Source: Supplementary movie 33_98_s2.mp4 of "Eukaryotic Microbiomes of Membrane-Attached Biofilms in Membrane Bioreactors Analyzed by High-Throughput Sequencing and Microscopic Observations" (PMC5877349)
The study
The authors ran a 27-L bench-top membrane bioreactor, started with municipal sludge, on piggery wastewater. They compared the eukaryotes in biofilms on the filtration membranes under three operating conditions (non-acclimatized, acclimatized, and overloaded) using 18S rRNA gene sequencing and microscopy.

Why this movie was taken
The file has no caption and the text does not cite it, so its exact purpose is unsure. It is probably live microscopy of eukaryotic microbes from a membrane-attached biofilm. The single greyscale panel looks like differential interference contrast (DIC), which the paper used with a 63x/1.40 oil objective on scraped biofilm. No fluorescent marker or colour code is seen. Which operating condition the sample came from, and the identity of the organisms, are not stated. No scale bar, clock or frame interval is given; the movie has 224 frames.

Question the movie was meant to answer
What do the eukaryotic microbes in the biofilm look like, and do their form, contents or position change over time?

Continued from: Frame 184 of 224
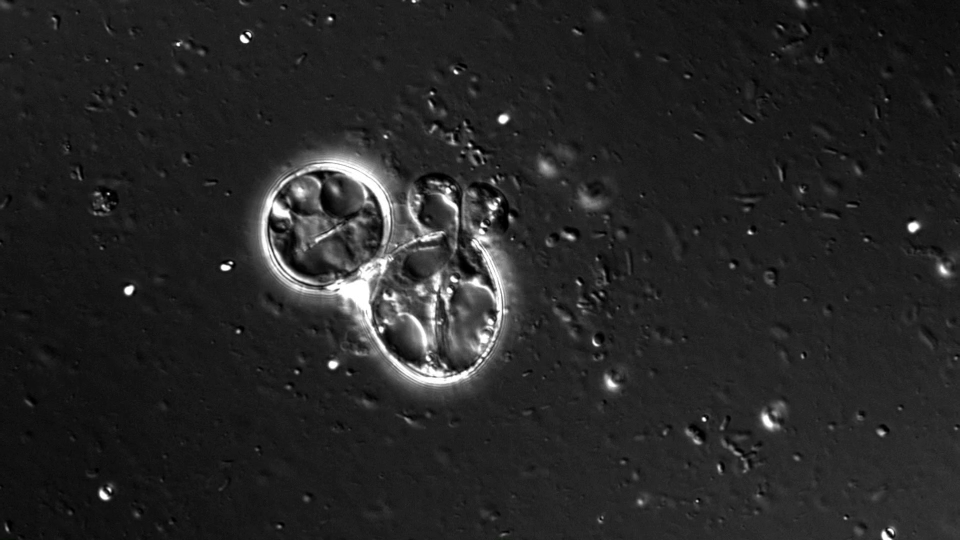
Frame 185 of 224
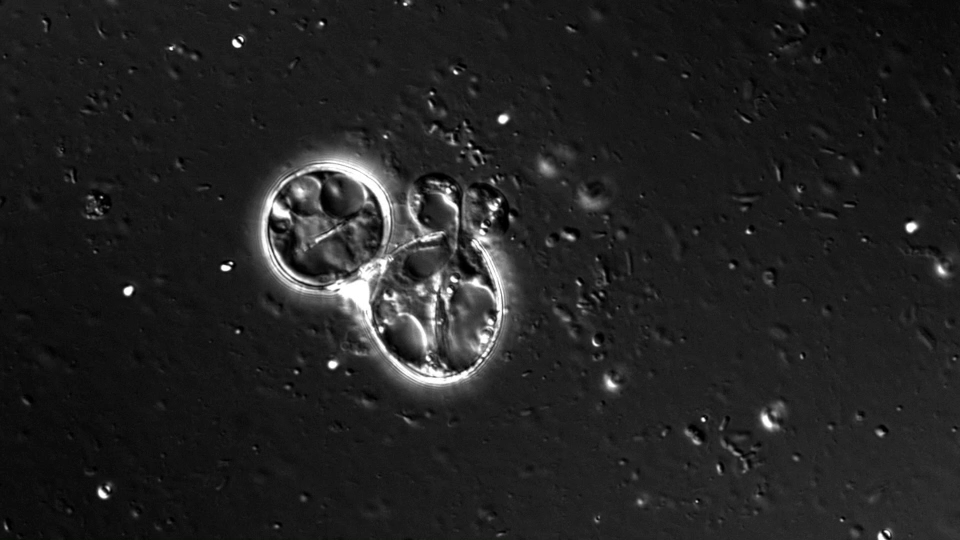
The pair stays quiescent over this step while slow flow carries loose material past it. The oval cell's strand, bulb, inner compartment and vesiculated body do not detectably change. The round cell also keeps its outline, vacuoles and streak, so neither cell is contracting, cycling a contractile vacuole or discharging quickly. A gradual leak could still go unseen in one step.

Beyond the round cell, the granular body, a rod and small grains all move outward and toward the sheltered downstream side, the rod again at a steeper angle. A bright grain farther out above the cell travels more, while a loose cluster of rods, probably bacteria, travels less. These unequal steps still share a direction, so particles probably ride at different depths, slower near the glass and faster away from cells and surface. Swimming is not needed. Bright grains close by hardly move, as before, so nothing suggests a feeding current.

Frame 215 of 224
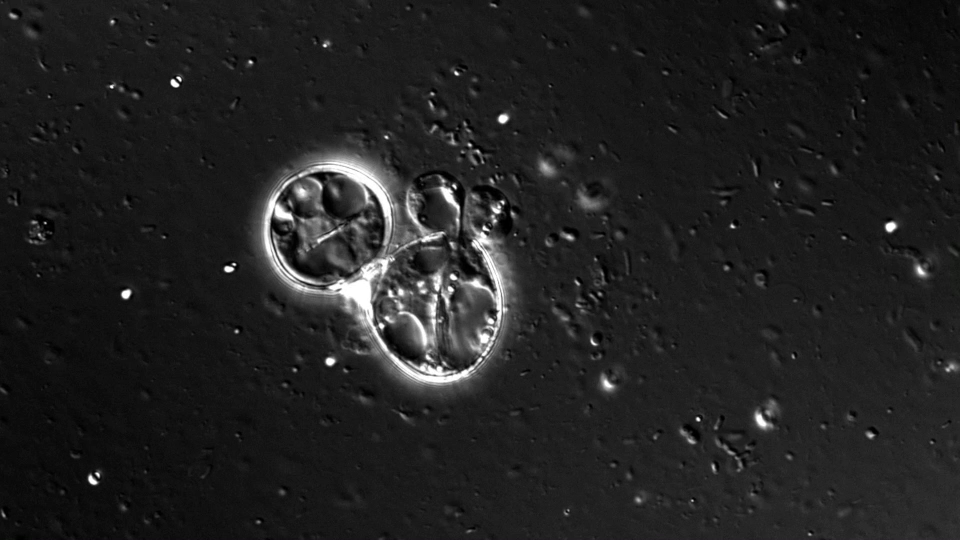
The oval cell has squeezed still more of its membrane-bound compartment out through the opening. The smooth bulb now fills most of the outer lobe and presses the granular material into a thinner cap, growing in projected area by about a quarter, while the compartment beneath the cell's margin loses about a third. The lobe itself widens by about a tenth and shoves the vesiculated body farther aside, so the bulb is both filling the pocket of cytoplasm and stretching it. Slow herniation under internal pressure fits this, as does early emergence from a cyst, though no cilia, struggling or pulsing vacuole favour the second. Inside the cell, granular cytoplasm and small refractile droplets occupy the space the compartment has left.

The round cell draws in slightly on its outer side, by only about 1%, so its shrinkage is slowing. It keeps its vacuoles and streak, so slow water loss or compression remains plausible but unproven.

Loose particles keep drifting steadily, but the granular body and a bright grain above it travel about three times as far as particles upstream. Flow closing behind the cells explains this less fully than I suggested; differing depths or friction with the surface probably contribute. Nothing is drawn to the cells as food.

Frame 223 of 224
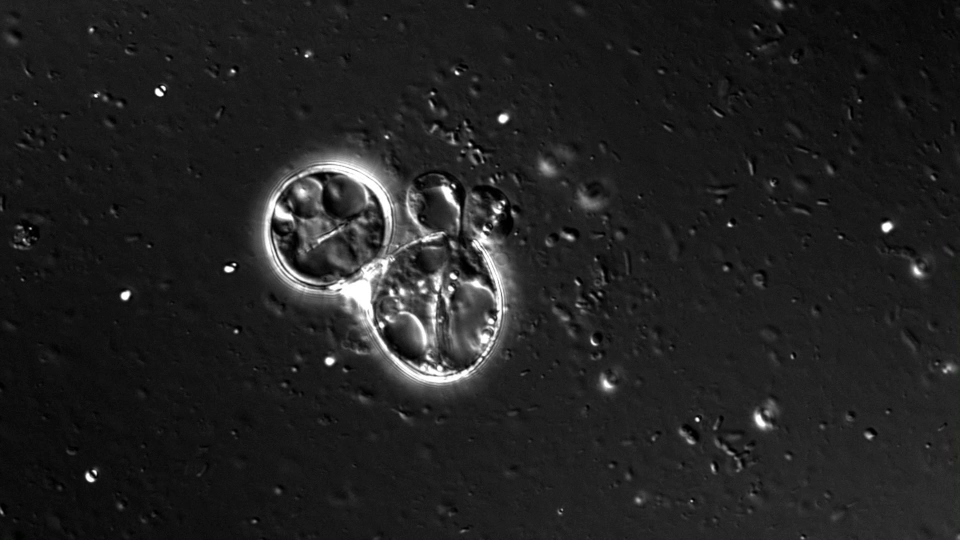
The pair ends this stretch quiescent, with the suspected extrusion either paused or too slow to register. The bulb still fills most of the lobe under its thin granular cap. The strand, the compartment beneath the oval cell's margin and the vesiculated body also keep their form, and both cells hold their large vacuoles. Only two image updates fall in this interval, so this rules out a fast discharge but not a slow leak, and it cannot separate herniation from early emergence from a cyst.

Flow continues to carry loose material. The granular body and the bright grain above it again travel roughly four times as far as grains upstream of the pair, while a loose grain below and downstream moves only slightly. That unevenness supports differing depths or surface friction over simple closing of flow behind the cells. The granular body keeps its form and shares its neighbours' direction, so it shows no motility, and nothing suggests feeding.

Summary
Two walled, vacuolated eukaryotic cells, probably protists or cysts, stay joined or lodged together while passive flow carries bacteria-sized particles past them. Neither swims, feeds or cycles a contractile vacuole. The oval cell's boundary is already broken at frame 1, and its contents leave through the gap in stages. By frame 20 a first vesicle stands outside, probably pinched off. Between frames 28 and 73 refractile droplets cross the gap into the two outer bodies, which are therefore extruded cytoplasm. Then a whole compartment follows: a neck enters the gap by frame 73, its tip is in the lobe by frame 90, and it rounds into a bulb that nearly fills the lobe by frame 223. The compartment inside dwindles to about a quarter of its frame-73 area.

Both cells also narrow steadily, most slowly at the end. The round cell loses about 16% of its width, and the oval one roughly 10-18% depending on direction. Held grains across the pair converge by 8-16%, so grains and cells draw in together. Other held grains separate or stay put, so this is not a uniform scale change. Slow water loss is one possible cause, unproven. Elapsed time is unknown, since no frame interval is given.

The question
The movie answers partly. Form is clear: smooth refractile boundaries, large vacuole-like inclusions, granular cytoplasm and a straight streak in the round cell (frame 1). Contents change: droplets, then a compartment, move out across the oval cell's boundary (frames 20, 48, 73, 90, 123, 178, 223). Size changes, with both outlines shrinking gradually (frames 1 to 223). Position changes little: the round cell is drawn toward its neighbour, apparently passively, while the granular body beyond it drifts away with the flow (frames 73, 178, 223). Identity, viability and operating condition remain unanswered, and my early peritrich suggestion never gained support.

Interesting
1. The compartment narrows to pass through a small opening and rounds up outside. From frame 73 to 223 the outlined areas inside and outside add up to nearly the same total, within about a tenth, so its membrane probably stays intact. Confidence is high for the transfer, lower for its cause. In Colpoda, excystment begins with a pulsing contractile vacuole; a steadily expanding vacuole then ruptures the outer wall, and a motile cell in a flexible membrane struggles out (PMC4070682). No pulsing, swelling or struggling is seen here, which favours herniation from a damaged cell, though other cyst types could differ. Membrane and viability dyes with z-stacks, and longer filming, would decide.

2. Both cells shrink, although only the oval one has a visible opening. Shared water loss, perhaps from evaporation concentrating the medium, could explain this; so could a change in coverslip spacing that lets flattened cells round up, with no loss of volume. Confidence is high for the narrowing and low for its cause. Sealed chambers, controlled osmolarity and z-stacks to measure volume would test it.

3. The two inclusions on the oval cell's outer side at frame 1 lose the border between them by about frame 123 and then look like one large body. Vacuoles may have fused, or crowding may hide their border. Confidence is low; time-lapse z-stacks with a vacuole membrane dye would decide.

